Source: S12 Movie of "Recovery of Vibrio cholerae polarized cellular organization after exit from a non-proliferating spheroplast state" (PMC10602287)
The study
V. cholerae is normally a curved rod. In L-arabinose it turns into viable, non-proliferating spherical cells (spheroplasts) with a deficient cell wall. The authors remove the L-arabinose and film single cells by time-lapse microscopy, asking what each cell-wall synthesis machinery contributes to cell shape and growth afterwards.

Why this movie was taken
It is one of a set in which a different cell-wall machinery is inhibited in each. Here an L-arabinose-induced spheroplast (N16961 derivative, strain EPV50), washed free of L-arabinose, is on an M9 minimal medium agarose pad at 30°C with 1 mg/ml cefsulodin, a β-lactam that inhibits the bifunctional peptidoglycan synthases (aPBPs; the main one in V. cholerae is PBP1a). Single bright-field panel, no fluorescent marker; according to the methods, each image is reconstructed from a stack of 32 bright-field planes spanning 1.6 µm below and above focus. One frame every 5 min, 238 frames; no clock or scale bar is visible in the frames seen, and the scale is not stated.

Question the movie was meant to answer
What happens to the shape, size and internal appearance of a spheroplast over time after L-arabinose removal when the bifunctional peptidoglycan synthases are inhibited, and does it divide?

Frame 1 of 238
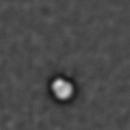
This is a single *Vibrio cholerae* cell that has lost its rod shape and must rebuild its wall if it is to recover it. Normally a thin peptidoglycan mesh between the inner and outer membranes resists turgor and holds the cell as a curved rod. In rod-shaped bacteria generally, the Rod complex (MreB, RodA, PBP2) inserts new strands along the sides, the FtsZ-organised divisome builds the septum, and bifunctional aPBPs, here chiefly PBP1a, both polymerise and cross-link glycan, and are thought to fill gaps and reinforce the mesh. L-arabinose left this cell's wall deficient. With the sugar gone but cefsulodin blocking the aPBPs, the experiment asks whether the other two machineries can restore a load-bearing wall, shape and division.

At the start the spheroplast is compact and nearly round, with no rod axis, as expected when turgor acts on a weak wall. It is not a perfect sphere: a smaller, brighter lobe bulges from one side, with a shallow notch beside it. This could be local wall weakness or a remnant of the former rod; one frame cannot show whether it is growing, nor does it establish a septum. The interior is fairly uniform and refractile, consistent with an intact, dense cytoplasm, with no clear vacuole and no sign of lysis.

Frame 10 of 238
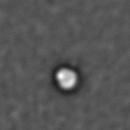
Over these 45 minutes the spheroplast rounds up rather than growing. The notch beside the lobe becomes shallow and almost disappears by about frame 9, and the lobe blends into the main body, while the overall size of the cell barely changes. This weakens the idea that the lobe was an expanding weak spot, and the notch did not deepen as a dividing septum would. Turgor and membrane tension probably smooth the outline because the deficient wall cannot hold an irregular shape, although a slight roll of the cell on the pad could hide part of the notch.

A compact bright focus persists at the edge where the lobe was. It looks stronger by the end only because the whole image brightens; relative to the rest of the cell it does not intensify. It may be dense cytoplasm or a curved piece of envelope acting as a lens; bright field cannot tell which. The cell stays intact and refractile, so blocking the aPBPs has not caused early lysis. Net growth and a rod axis are not yet visible, perhaps because wall and biomass synthesis are still restarting.

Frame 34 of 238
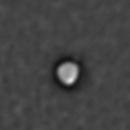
The spheroplast survives these two hours and starts to enlarge, but only slowly. Its refractile body gains about a fifth in area, more in width than in length, so it becomes rounder overall, with one slightly narrowed end but no rod axis or constriction. Growing rods would normally complete at least one doubling in this time, so biomass synthesis or envelope expansion is still limited. The delay need not come from blocking the aPBPs: one untreated spheroplast filmed in the same study also stayed almost the same size for its first three hours. The remaining Rod and divisome machineries have not yet visibly restored shape or division. The narrowing could reflect uneven wall stiffness, or the cell presenting a different side.

The bright focus at the former lobe fades, returns, then is lost by frame 22, when another appears near the opposite, narrowing end and stays there. This weakens my suggestion that the first focus marked a lasting local structure. Rolling of the cell, redistribution of dense cytoplasm, or local envelope curvature are all possible. The general dimming at the end also affects the background, so it is not evidence of cytoplasmic loss; the cell remains refractile and unlysed, with no clear vacuole.

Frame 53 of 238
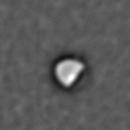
The spheroplast now enlarges clearly and loses its rounded form over about 95 minutes. Its refractile body gains roughly a third in area, but one side flattens. A corner appears by frames 37–40, sharpens by frame 47 and then extends more slowly, while the narrow end becomes a second corner, giving a D-shape. This suggests that biomass synthesis has resumed despite aPBP inhibition, without orderly rod elongation or a septum.

Turgor should round out a thin, weak envelope, so this straight face needs explaining. The inner membrane may be pulling away from the outer membrane there as the periplasm swells; if so, the refractile body is only the cytoplasm. A faint grey zone beyond the face by frame 53 fits this but could be optical halo. Uneven wall stiffness or outgrowth at two corners remains possible.

The bright focus now stays beside the flat face, favouring a local structural or optical feature. The earlier egg shape was probably the start of this asymmetry.

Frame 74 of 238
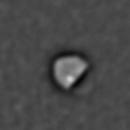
The spheroplast keeps growing over these 105 minutes, and its straight face now looks more like an internal boundary than a true cell edge. The refractile body gains roughly two fifths in area, with no rod axis or septum. Biomass synthesis therefore continues with the aPBPs inhibited, while the Rod and divisome machineries have not visibly restored shape or division.

The faint zone beyond the flat face becomes clearer from about frame 63, and by frames 71–74 it is a pale crescent with a weak curved border that roughly completes the cell's round outline. This strengthens the swollen-periplasm interpretation: the inner membrane probably spans the cell as the flat face, with dilute periplasm beyond it, enclosed by the outer membrane. In an untreated spheroplast of the same study, a periplasmic fluorescent protein fills just such a pale zone and a cytoplasmic one is excluded from it; this cell has no marker, so here it remains inference. A nearly flat membrane would imply little pressure difference across it, unlike a turgid outer edge. Spheroplasts of other Gram-negative bacteria also form a large periplasm when their outer membrane expands faster than the inner one (PMC7264237).

The bright focus persists near the face; its identity is still unclear. The cell's dimming accompanies a darker background, so it does not establish cytoplasmic dilution.

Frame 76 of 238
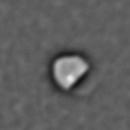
The spheroplast holds its lopsided architecture over these 10 minutes: the refractile body, probably the cytoplasm, gains only a few percent in area, and no rod axis or septum forms. A step this small is what its steady growth of about a fifth per hour would give, though the brightening image makes it uncertain.

The pale compartment beyond the flat face may swell slightly, its weak curved border being easier to follow and lying a little farther out by frame 76. If it is periplasm, water and solutes are probably still accumulating there, while the outer membrane stretches or gains material. The step is small, and the brighter image makes faint structures easier to see, so later frames must confirm it.

The bright focus stays beside the face, which supports a stable local feature. Cell and background brighten together, supporting the view that the earlier dimming was largely illumination rather than loss of cytoplasm.

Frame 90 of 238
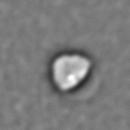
The cytoplasm now pushes into the pale compartment, after keeping its straight face for most of these 70 minutes. The refractile body gains nearly a quarter in area, and between frames 85 and 88 the face bows outward and stays convex at frame 90, blunting the corners. Such a quick change of shape during steady growth suggests that the inner membrane gave way or was rearranged, perhaps by detaching at its edges, or that pressure shifted slightly toward the cytoplasm. A tilt of the cell could also contribute.

The pale crescent persists with its curved border farther out, supporting continued expansion of the outer envelope, although the bowed face now takes up part of the space. A membrane that can move within this outline fits the swollen-periplasm reading better than a rigid, flat cell wall.

The opposite edge has a shallow dent that does not progress into a septum. The focus persists beside the face, joined by a brighter rim. Growth continues without rod recovery, division or lysis.

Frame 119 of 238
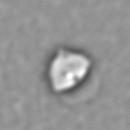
The spheroplast develops two local defects over these 145 minutes while its growth slows: the refractile cytoplasm gains only about a tenth in area. On the face bordering the pale compartment, a dark notch appears beside the bright focus by frame 100 and deepens. The inner membrane is probably folding inward there, or a small periplasmic pocket is pushing into the cytoplasm. A one-sided attempt at septation is possible, but no matching constriction forms across the cell.

On the opposite side, the earlier dent smooths out by about frame 105. Near there, a small pale point emerges by frame 114 and becomes a narrow spike by frame 119. This is probably a bleb forced through a weak site in the envelope, plausible if aPBPs normally repair wall gaps, although bright field cannot tell cytoplasm from outer membrane.

The pale crescent persists and reaches farther around one corner, supporting continued envelope expansion. The cell remains refractile and unlysed, with neither rod recovery nor division.

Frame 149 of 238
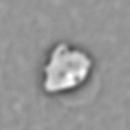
The spheroplast resumes growth after its near-standstill, and now pushes out local protrusions instead of enlarging evenly. Over these 150 minutes the refractile body gains roughly 30% in area, mostly on the side away from the pale compartment. The spike thickens slowly into a knob by about frame 139, then by frame 149 becomes a broad, refractile arm continuous with the main body. This suggests that cytoplasm has entered what began as a narrow bleb. The corner at one end of the face also extends, and a second small point with a dent beside it forms between them by frame 149. Without aPBP repair, turgor probably drives cytoplasm through weak patches while stiffer wall between them holds back; misplaced Rod-complex insertion could contribute, since an untreated spheroplast of the same study extends corners of this kind into rods.

The pale crescent's border keeps creeping outward, so the envelope is still expanding, though far more slowly than when the compartment first opened. The face notch persists without crossing the cell, weakening the septum idea. Dim internal patches become more distinct, possibly membrane infoldings or vacuoles, or just thickness differences. The cell remains unlysed and undivided.

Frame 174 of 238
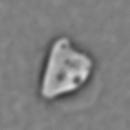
The cytoplasm abruptly reshapes on the side away from the pale compartment. Over these 125 minutes its refractile body gains nearly 30% in area. The second point sharpens into a spike between two concave dents, then vanishes within one 5-minute step, between frames 166 and 167; the bulge it leaves flattens by frame 170 into one straight edge from the arm to the opposite corner. Slow growth could hardly do this so fast. The inner membrane was probably pinned to the outer envelope at the spike and sprang back, then into a taut span, when that attachment failed. This makes my earlier picture of blebs forced out by turgor less likely, at least for this spike, since turgor should not leave concave or straight edges.

The face notch becomes a round dark spot almost enclosed by cytoplasm, and other spots sharpen, including one in the arm. These are probably vacuoles or deep periplasmic infoldings, not a septum; in an untreated spheroplast of the same study, a similar dark spot held the periplasmic marker and lacked the cytoplasmic one. The pale crescent's border moves outward, so envelope expansion continues. There is still no rod recovery, division or lysis.

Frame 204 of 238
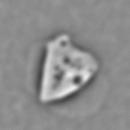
The cytoplasm keeps growing at the pace it has held for several hours, gaining roughly 30% in area over 150 minutes, still without rod recovery or a septum. The gain is spread around the cell, about a third of it along the side facing the first pale compartment, where the inner membrane bows further outward.

A second pale zone emerges beyond the straight edge left by the lost spike, with a faint curved border visible from about frames 178–180, within about an hour of the spike's loss. This supports an inner membrane detached from the outer envelope, and suggests that periplasm now swells on two sides. The edge stays straight between the lower corner and a new corner beside the arm, probably two points where the membranes remain attached. The first compartment's border also moves outward and becomes rounder, as expected if the outer membrane is still expanding.

Cytoplasm now surrounds the former face notch, which has become a distinct round dark spot, while the central patch elongates and splits into several. These look increasingly like vacuoles, perhaps formed from infolded inner membrane as its area outpaces cytoplasmic volume; continuity with the periplasm cannot be ruled out.

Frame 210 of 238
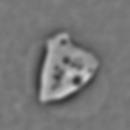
The cytoplasm begins to bulge into the second pale compartment, much as it did into the first, but more gently. Over these 30 minutes its refractile body gains only a few percent in area, and the straight edge becomes slightly convex along its lower and middle parts, most clearly by frames 208–210, with a shallow hollow left below the arm. The corners at either end barely move. This fits an inner membrane still held at those points while the span between them yields as cytoplasmic volume grows, and it argues against a rigid wall there. The faint outer borders of both compartments do not measurably shift, so any further envelope expansion is too slow to see.

The round dark spot stays in place with a sharp outline, while the patches near the centre and toward the opposite corner become somewhat better defined and partly linked. They behave as persistent structures, probably vacuoles or connected membrane infoldings, and do not line up as a septum. There is still no rod recovery, division or lysis.

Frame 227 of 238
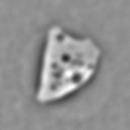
The cytoplasm reshapes again at its arm end while continuing to grow, its refractile body gaining roughly 15–20% in area over 85 minutes. The corner beside the arm smooths out by frame 224, and by frame 227 one nearly straight edge runs along the second pale compartment to a sharper arm tip. That corner was therefore not the lasting attachment I proposed, and the bulge toward this compartment has flattened; the membrane probably came free and tightened.

On the arm's other side, the cytoplasm extends outward into an angular shoulder, leaving a concavity that deepens from frame 219. Inner membrane held at separate points would draw such a curve, though uneven wall stiffness could contribute. No clear new pale compartment shows beyond it.

The central dark spot becomes darker and rounder, and the linked patches beside the straight edge resolve into separate spots, favouring vacuoles over open infoldings. The cell remains unlysed, with no rod axis or septum.

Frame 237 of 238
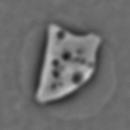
The cytoplasm keeps being drawn out at separate points, so the cell ends close to 20 hours larger but neither rod-shaped nor divided. Over these 50 minutes its refractile body gains about 9% in area, so growth has not slowed, and most of the gain is at the shoulder. The blunt shoulder opposite the arm narrows to a single pointed corner by frames 234–235, and the edge below it straightens, then turns concave by frame 237, while the hollow beside the arm persists. Concave edges between corners fit an inner membrane pinned at a few sites and pulled taut, with little outward pressure. The faint outer border now traces much of a round outline around the cell, and the corners lie near it, supporting attachment to an outer membrane around swollen periplasm.

The spots beside the straight edge darken and separate further, probably as vacuoles. Others form a broken row from the central spot to the opposite edge, but without matching constriction this is not evidence of a septum. The bright focus fades and returns between frames, so its weakness at the end may be optical. With the aPBPs inhibited, biomass and envelope still grow, without visible shape recovery or lysis.

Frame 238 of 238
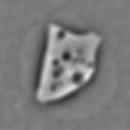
The spheroplast holds its shape over these last 5 minutes: the corners, the concave edges and the area of the refractile body do not measurably change. This is expected at its slow growth rate, and it shows that this angular form is stable between the sudden rearrangements.

The larger dark spots keep their places, as persistent vacuoles would. The fainter ones in the broken row blur and shift slightly, and one spot beside the straight edge looks more joined to its dim neighbour. These changes are within focus variation, but a row this loose, still without a matching constriction, further weakens any septum reading. The bright focus partly recovers, in keeping with the frame-to-frame flicker it has shown, so its earlier weakness does not show a loss. Allowing for the brighter image, the outer border keeps its place, so the outer membrane has not visibly collapsed.

The movie therefore ends with an enlarged, apparently intact cell. With the aPBPs inhibited, growth has continued without rod recovery or division; viability itself is not tested here.

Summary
The spheroplast grows for nearly 20 hours without rebuilding an orderly wall. It begins compact and lobed and rounds up by 45 min without net growth. Growth is slow until about 3 h, then the refractile body's area rises by about a fifth per hour until about 7.5 h, almost stops until about 9 h, and continues at about a tenth per hour to the end. One face flattens (D-shape by 4 h 20 min). A pale compartment beyond that face, clear by about 6 h, is probably swollen periplasm between detached inner and outer membranes.

The refractile body, probably the cytoplasm, then reshapes within that envelope. It bows toward the compartment at about 7 h and extends a spike by about 10 h that becomes an arm by 12 h. A second spike is lost within 5 minutes at about 14 h, and another pale zone appears there just before 15 h. Dark spots, probably vacuoles, sharpen and multiply. By the end, concave edges join pointed corners inside a faint, nearly round outer border. From first to last frame, the refractile body's projected area grows roughly nine- to tenfold.

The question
For this cell, the movie clearly shows enlargement into an angular, vacuolated form, with no recovered rod and no division. Frames 1 and 238 show the size change; frames 74, 119 and 210 show the flat face, notch and spike, then arm and vacuole-like spots. No constriction ever crosses the cell, and it does not lyse.

Untreated spheroplasts in the same study turn corners into rods and divide within about 7–8 h, so failure here goes with cefsulodin. Rods given the drug in a sister movie also lose their shape and swell into undivided, angular, spotted cells. At a tenth of this dose cefsulodin is reported to inhibit PBP1B specifically in V. cholerae (PMC4063736), and 1 mg/ml has been used as aPBP inhibition (PMC8092314). A few single cells cannot exclude off-target effects, or show whether Rod-complex and divisome synthesis continued. The identity of the compartments in this cell remains inferred.

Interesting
1. The outer envelope expands faster than the cytoplasm fills it beside the flat face (frames 74–119, 210, 238). Outer-membrane growth may continue while its coupling to the inner membrane fails, as described in spheroplasts of another Gram-negative species (PMC7264237). Fairly confident of the compartment, because periplasmic mCherry fills a matching pale zone in an untreated sister cell; less of the cause. Test with cytoplasmic and periplasmic fluorescent proteins plus an outer-membrane label, with and without cefsulodin.

2. The face notch (frame 119) becomes an enclosed round spot (frame 210) that persists to the end. At least one vacuole may therefore arise from infolded inner membrane and hold periplasmic fluid. In the untreated sister cell a similar spot carried the periplasmic marker, but it reopened, whereas this one stays. Moderately confident; an overlying infolding could look the same. Test with a periplasmic reporter, photobleaching the spot to see whether it still exchanges with the periplasm, or electron tomography.

3. Corners persist, then an edge snaps (frames 166–167), suggesting a few inner-to-outer membrane attachments, perhaps at residual peptidoglycan. Alternatively, corners and spikes are rod outgrowths that stall: untreated spheroplasts pass through an angular stage, while one treated with the MreB inhibitor A22 stays rounded. Speculative. Test by labelling peptidoglycan with fluorescent D-amino acids, tracking Pal and MreB, shifting osmolarity to see which corners hold, and adding A22 with cefsulodin.

